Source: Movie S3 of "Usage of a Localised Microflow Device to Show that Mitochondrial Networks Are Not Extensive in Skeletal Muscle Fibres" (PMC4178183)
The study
The authors use a microflow device, the multifunctional pipette, to deliver compounds to a small region (typically 30 µm across) of single skeletal muscle fibres isolated from the flexor digitorum brevis (FDB) of adult C57BL/6 mice. Side channels suck the solution away again. They test whether mitochondria in these fibres are connected to each other.

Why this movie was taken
50 mM H2O2, which interferes with removal of mitochondrial superoxide, is applied to the end of one fibre loaded with MitoSOX Red, an indicator of mitochondrial superoxide that is not easily oxidised by H2O2 itself. Confocal imaging; colours run from black (low signal) to white (high). The main view enlarges the fibre end; the lower-right box shows the whole fibre and two other fibres. The clock (min:s) is zero when H2O2 starts; application is then continuous. Frames run from -00:35 to 04:12, about 7 s apart. A bright white halo before zero is sulforhodamine B dye marking the area reached by the flow. No scale bar is seen in the frames checked.

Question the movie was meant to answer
Does the MitoSOX Red signal change during local H2O2 application, and if so when and where?

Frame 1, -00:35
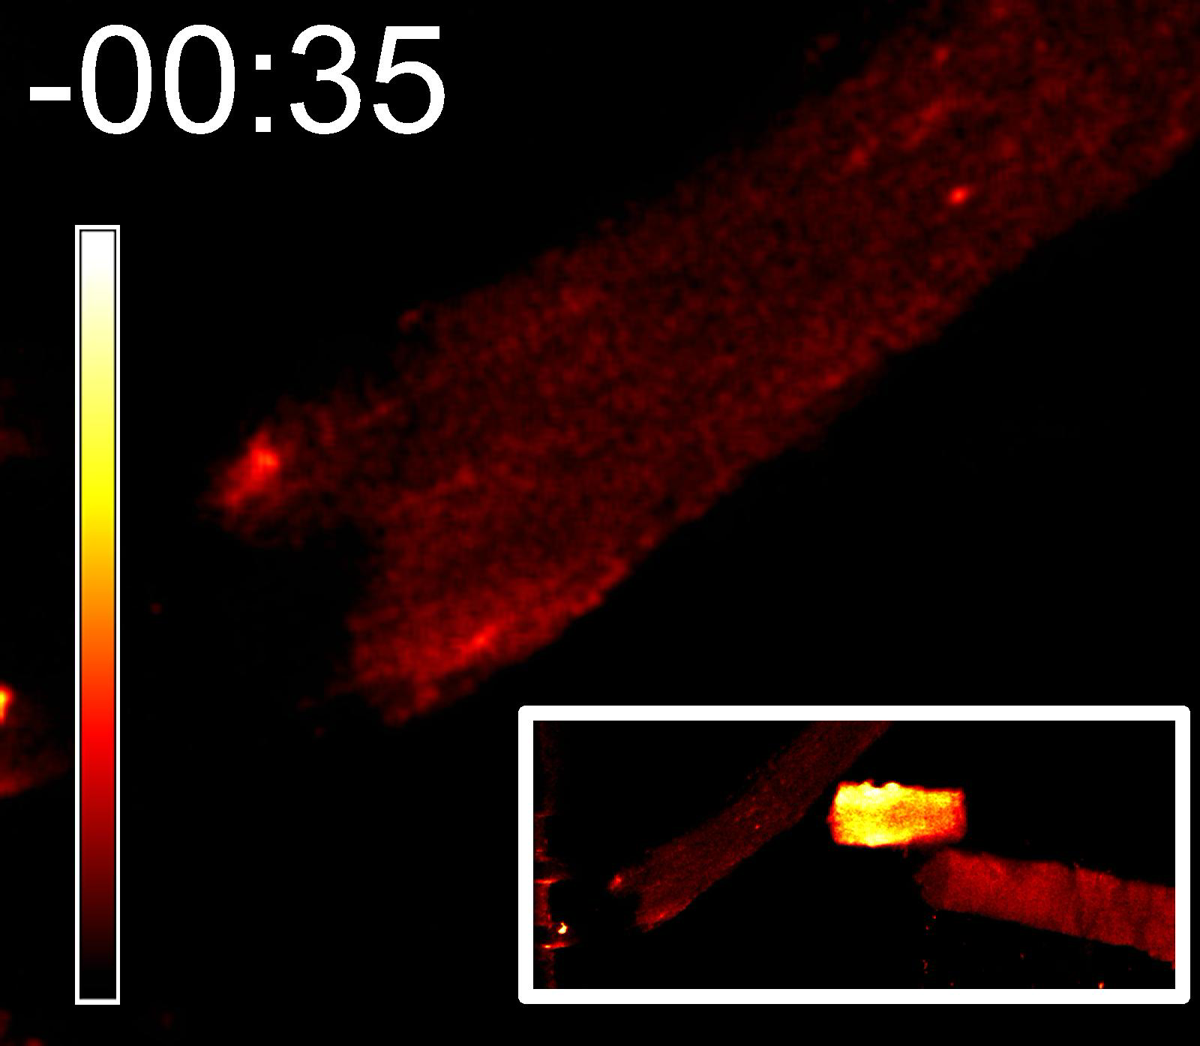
This is a single adult FDB muscle fibre at rest, its mitochondria making superoxide slowly enough for removal to keep up. Such a fibre is one long multinucleated cell, packed with myofibrils and with mitochondria lying between them and beneath the surface membrane. Electrons leaking from the respiratory chain form superoxide in the matrix; superoxide dismutase converts it to H2O2, which peroxidases then clear. MitoSOX Red enters mitochondria driven by their membrane potential and fluoresces once oxidised. Oxidised probe persists, so the signal reports accumulated oxidation, and a rise would mean superoxide is outpacing removal.

H2O2 will soon load this pathway at one end only. If mitochondria act independently, the response should stay near the exposed end; if they are coupled, or a diffusible signal passes between them, it could spread along the fibre.

For now the target fibre is dim and finely grained along its length, with no gradient away from the end. Small brighter patches at the forked tip and lower edge may be denser mitochondria, nuclei that have bound oxidised probe, or slight isolation damage. In the overview, one neighbouring fibre is also low, though about twice as bright as the target's shaft, so resting probe oxidation or loading differs between fibres. The short, blunt one is intensely bright, probably because it has hypercontracted and is dying. The intact neighbour can serve as an unexposed control for change over time.

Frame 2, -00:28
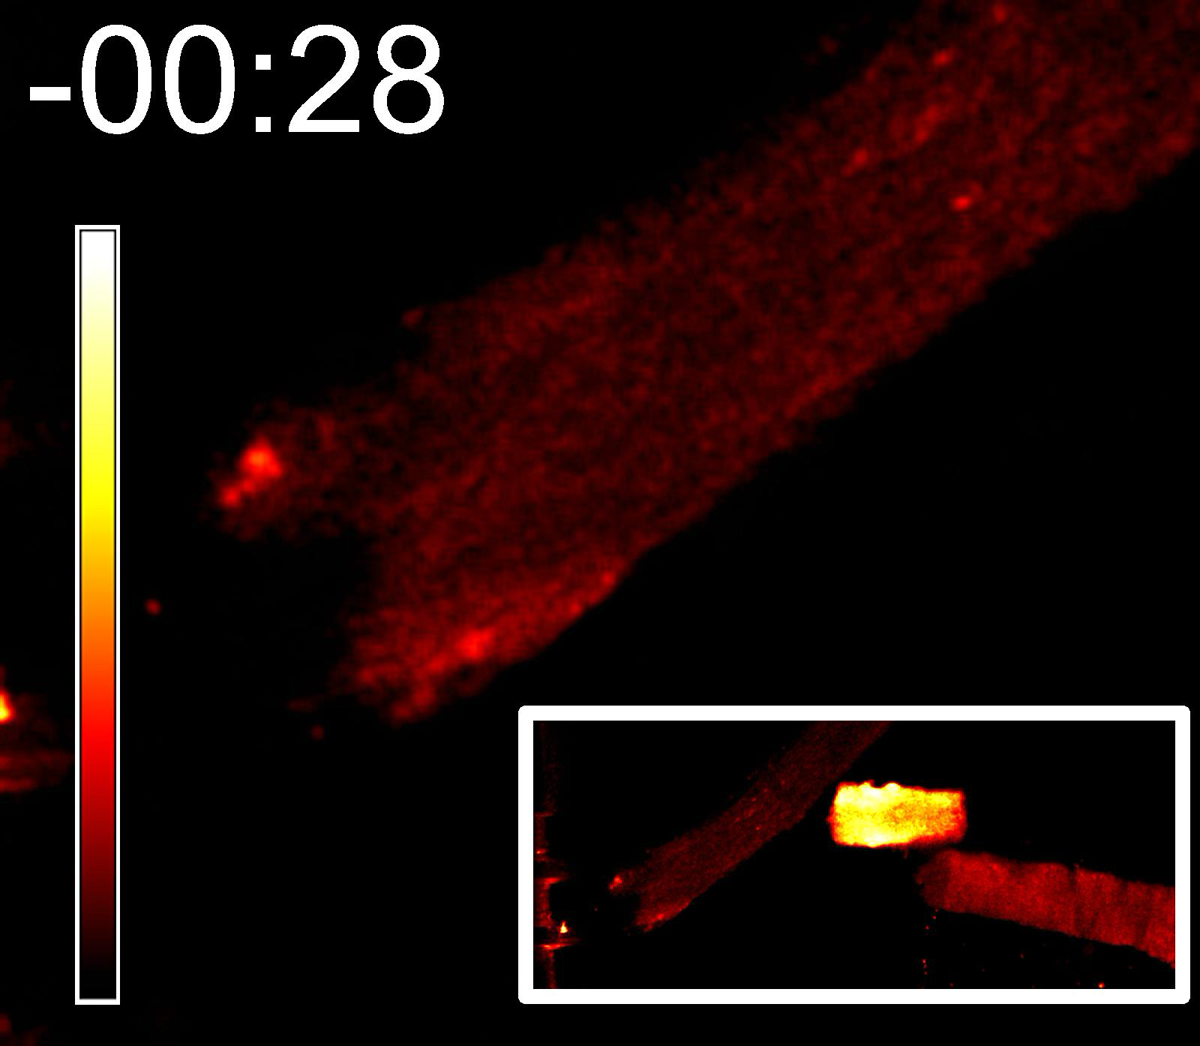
The fibre remains at its resting balance, with mitochondrial superoxide still being removed about as fast as it forms. The MitoSOX Red signal stays low along the enlarged end, with no rise or gradient developing over these 7 s. The patches at the forked tip and lower edge persist in the same places. Their slightly altered outlines, like the reshuffled fine grain of the interior, are no larger than scan noise or a small focus shift would give, so they are not evidence of single mitochondria flashing.

The intact neighbour and the short, bright fibre also hold their levels. Because oxidised probe accumulates, this steadiness suggests that scanning itself is not driving rapid oxidation, although two frames cannot exclude a slow drift. It also suggests that whatever made the short fibre bright is not visibly spreading to the others through the bath.

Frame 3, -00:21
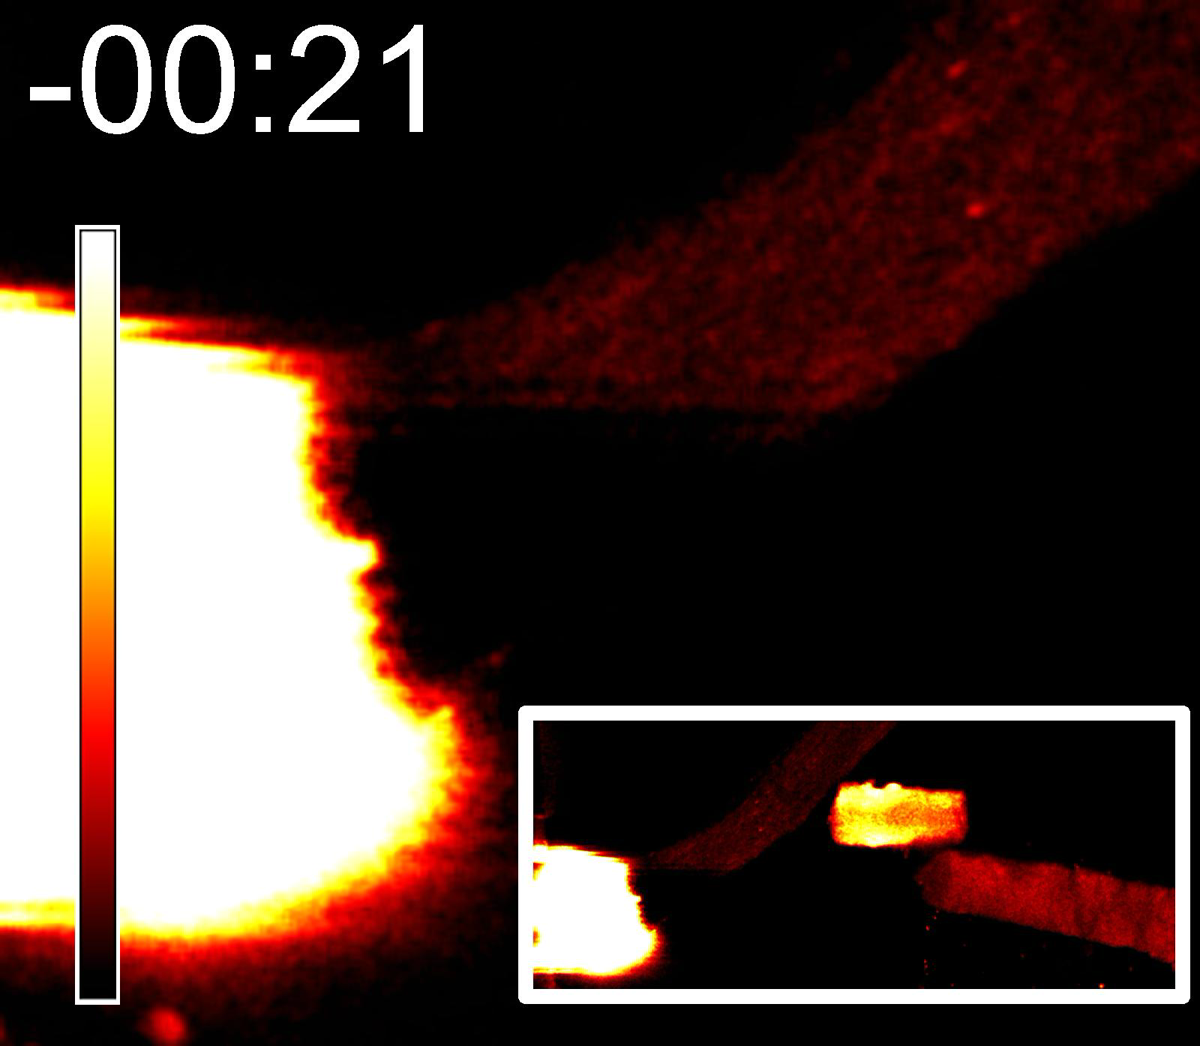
The fibre has not begun an oxidative response: H2O2 is still 21 s away, and the saturated halo at its tip is sulforhodamine B in the solution outside it, not MitoSOX Red. The dye marks the flow zone, whose bright area stays near the tip because side channels retrieve the solution. That leaves the rest of this fibre and both neighbours outside the visible delivery area, although trace dye below detection cannot be excluded.

The fibre itself appears to have been mechanically disturbed. Spots within its visible shaft have shifted slightly, and its end is abruptly lost below one scan line while the neighbours still image normally at that level. Flow or suction probably displaced the end or lifted it out of focus mid-scan; this is not retraction or contraction. The shaft remains dim, perhaps slightly dimmer through defocus, so flow alone has caused no visible superoxide rise there. The tip is unreadable, which matters for later comparisons of its brightness.

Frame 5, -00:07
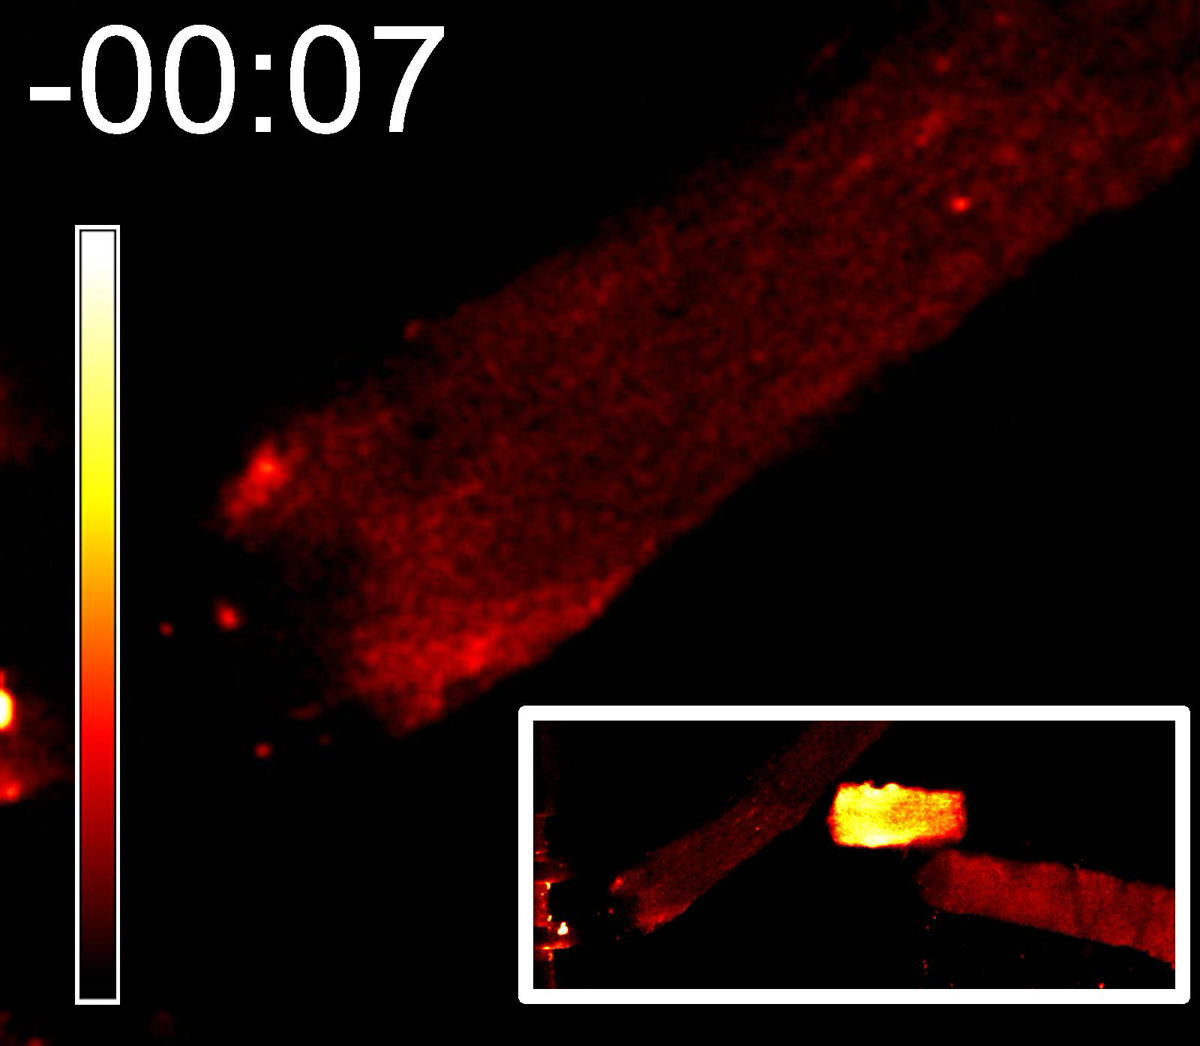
The fibre comes through the dye test still at its resting redox balance, with no sign that flow alone pushed mitochondrial superoxide beyond removal. At -00:14 the sulforhodamine B was still on and the end still missing; by -00:07 the dye has gone and the end is back, with its forked tip, marginal patches and dim grain much as at rest. This recovery supports the earlier reading of reversible displacement by flow or suction rather than contraction or retraction.

The core and shaft match their resting levels, but the lower margin reads about a quarter brighter and a very faint signal lies in the notch between the prongs. Trace dye or a small focus change at the end would explain this more simply than new superoxide. No bright dye fills the tip. Sulforhodamine B crosses intact membranes poorly, so this argues against gross rupture of the surface membrane, though a small leak could go unseen. The few bright remnants lie outside the fibre, near the pipette.

Both neighbours are within their earlier range. The tip is again a usable baseline, with that reservation for its lower margin, but H2O2 flow could displace it similarly.

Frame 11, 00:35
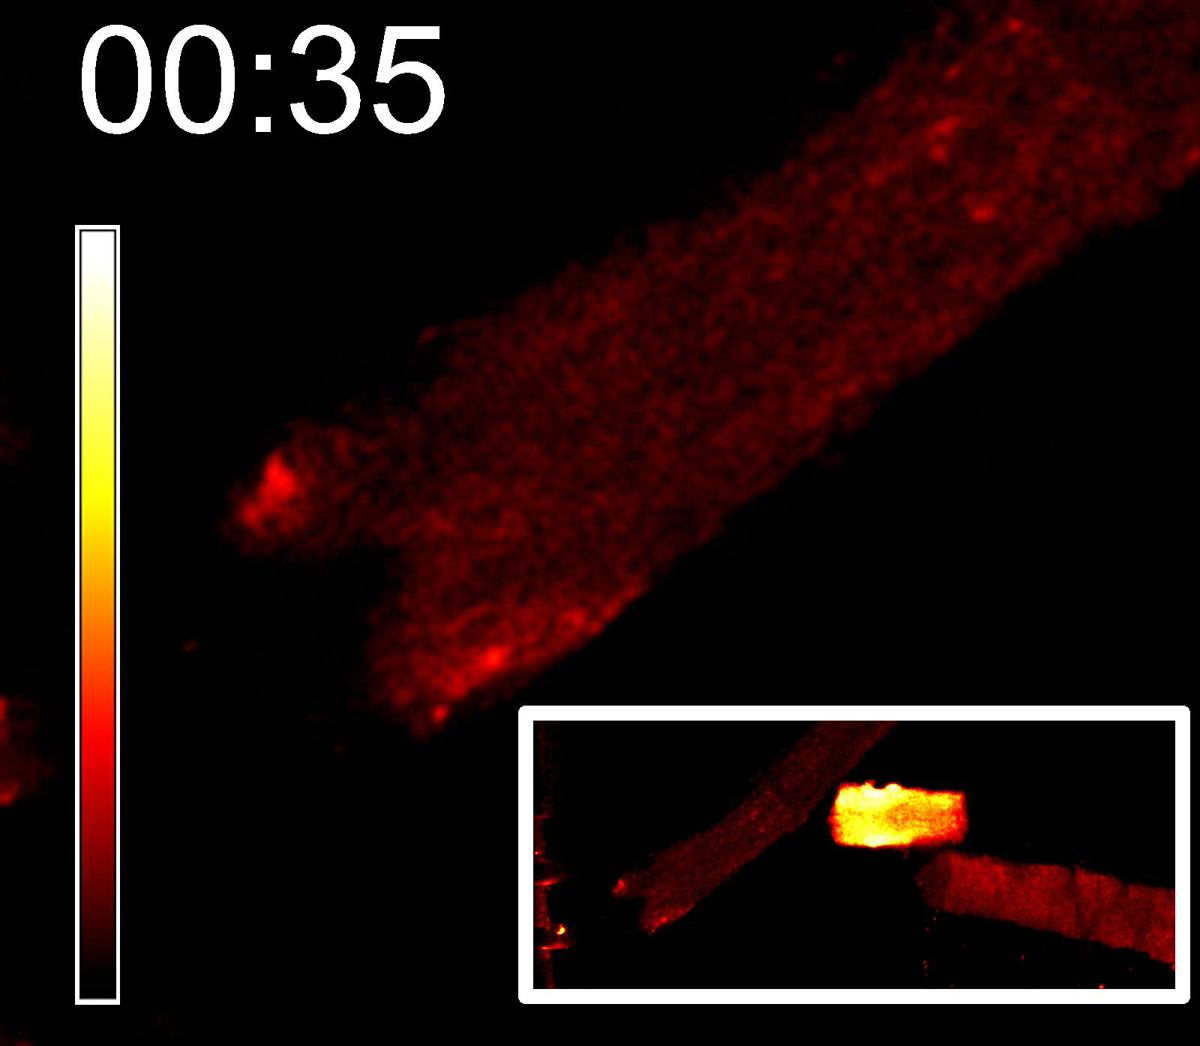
The fibre has not visibly responded to 35 s of H2O2. MitoSOX Red stays low along its length, with no rise at the exposed end and no gradient spreading from it. If the flow is reaching the fibre, H2O2 has probably entered the tip within seconds, since it crosses membranes readily. Defences simply coping is a weak explanation for the lag at 50 mM: in cultured human cells, the capacity to hold internal H2O2 low is already exceeded at about 40 µM outside (PMC4891068). More likely, superoxide has not yet built up or has not yet oxidised enough probe to show, or delivery has been slow. The absence of an immediate jump also fits the probe's resistance to direct oxidation by H2O2. Delivery itself is unseen without dye.

The tip stays in view, unlike in the dye test, although its outline alters and a spot on its lower edge sharpens, then softens. Landmarks on tip and shaft shift slightly the same way without drawing closer, so flow or focus drift is likelier than contraction, and the spot is not a convincing local response. Both neighbours hold steady.

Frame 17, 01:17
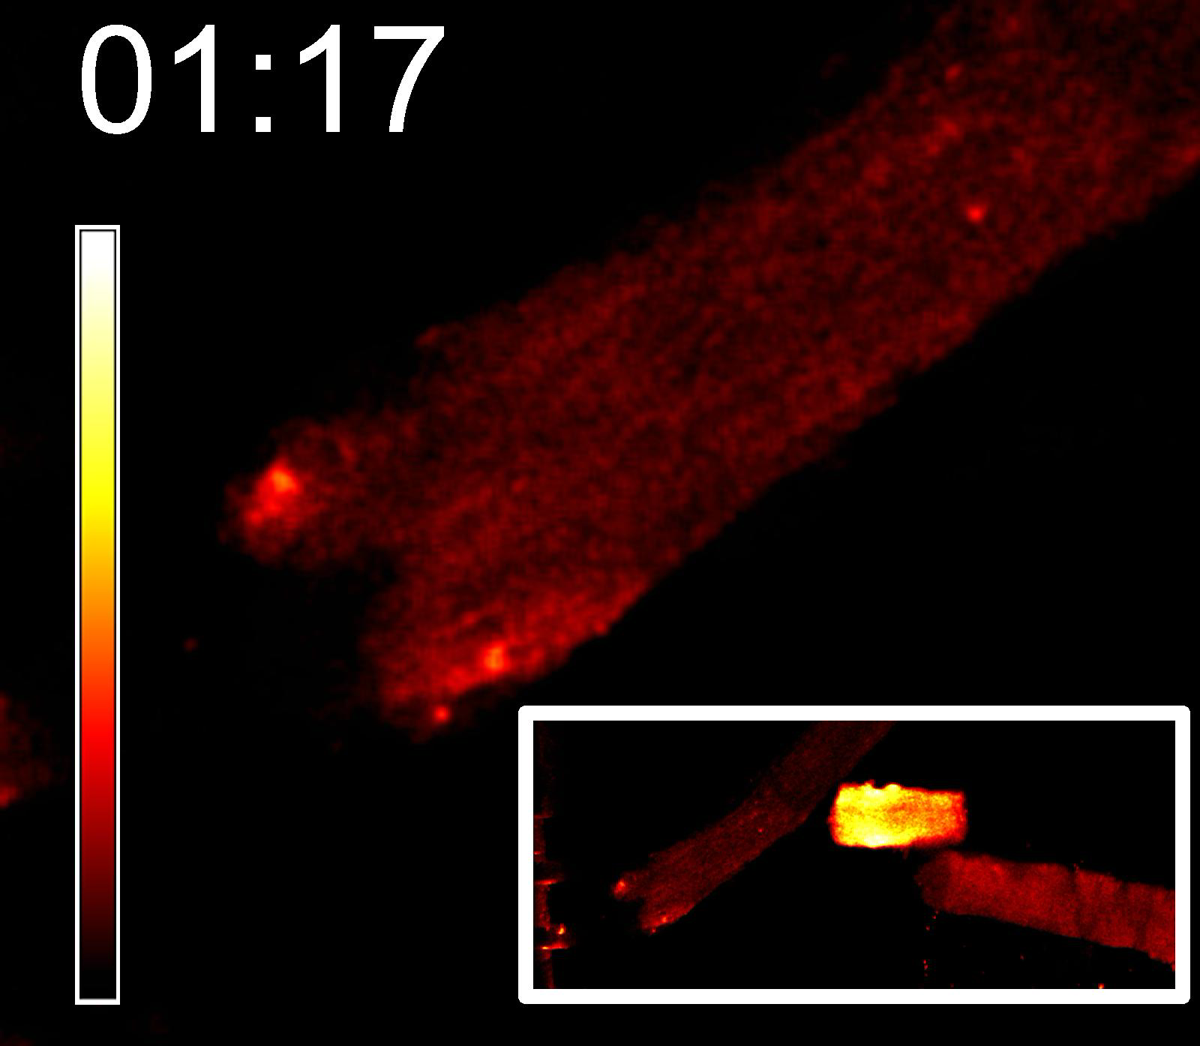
The exposed end may be starting to accumulate oxidised MitoSOX Red, but most of the fibre is still holding its superoxide balance after 77 s of H2O2. The patch on the upper prong of the forked tip brightens at 00:56, slips back at 01:03, then is brighter at 01:10 and 01:17. The spots on the lower edge also end brighter, while the shaft between them and beyond stays dim, with at most a slight lift near the tip.

If real, this is where H2O2 should first strain removal: probably, peroxidases there are becoming overloaded and superoxide is starting to outlast its clearance. Patches rich in mitochondria, or nuclei binding oxidised probe, would show it first. Focus remains a rival explanation, because a spot far up the shaft sharpens too and the tip's rise is not steady. Both neighbours show no matching increase, which argues against a general gain in signal. No wave is travelling along the fibre.

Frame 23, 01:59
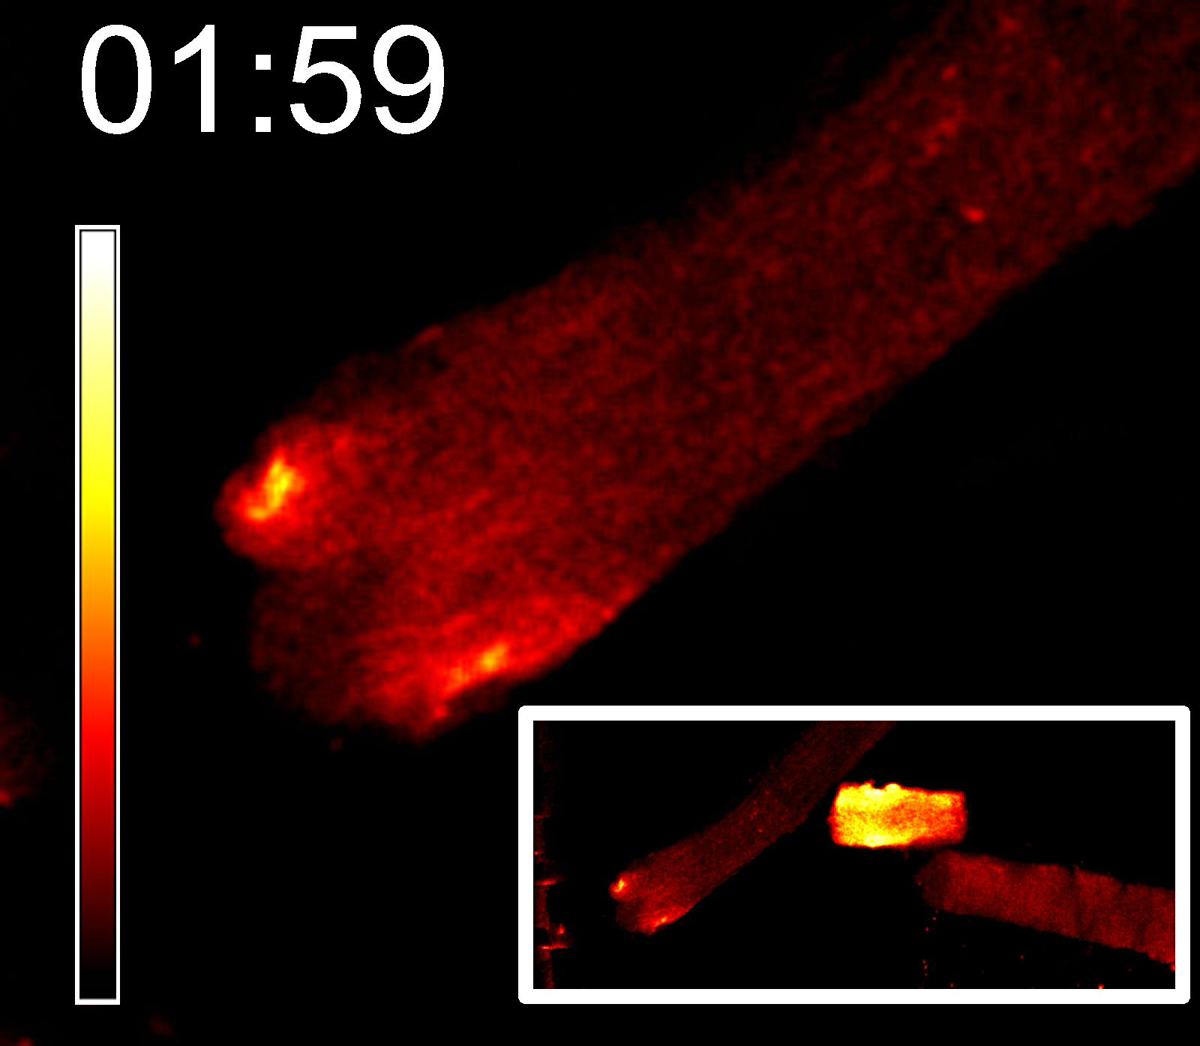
The exposed end is now oxidising MitoSOX Red faster than at rest, so superoxide is probably outpacing removal there, while mitochondria farther along the shaft still largely hold their balance. After a dip at 01:38, the upper prong and lower margin step up at 01:45 and are brightest or nearly so by 01:59. The rise now includes the fibre's interior near the tip, where lengthwise streaks suggest mitochondrial rows between myofibrils. This strengthens the earlier tentative reading: the far shaft spot is dimmer than at 01:17 and the intact neighbour does not rise, arguing against a general gain in signal.

The notch between the prongs also fills with faint signal, clearest from 01:45, so the "fork" was probably partly fibre too dim or out of focus to see; focus may therefore contribute to the step.

The signal fades smoothly away from the tip, with no sharp travelling front. H2O2 could diffuse well beyond the tip in two minutes, but it can also leave through the surface membrane along the shaft, be retrieved by the side channels around the end, and be consumed inside. Any of these could keep the gradient short so far. Strong coupling between mitochondria is not evident.

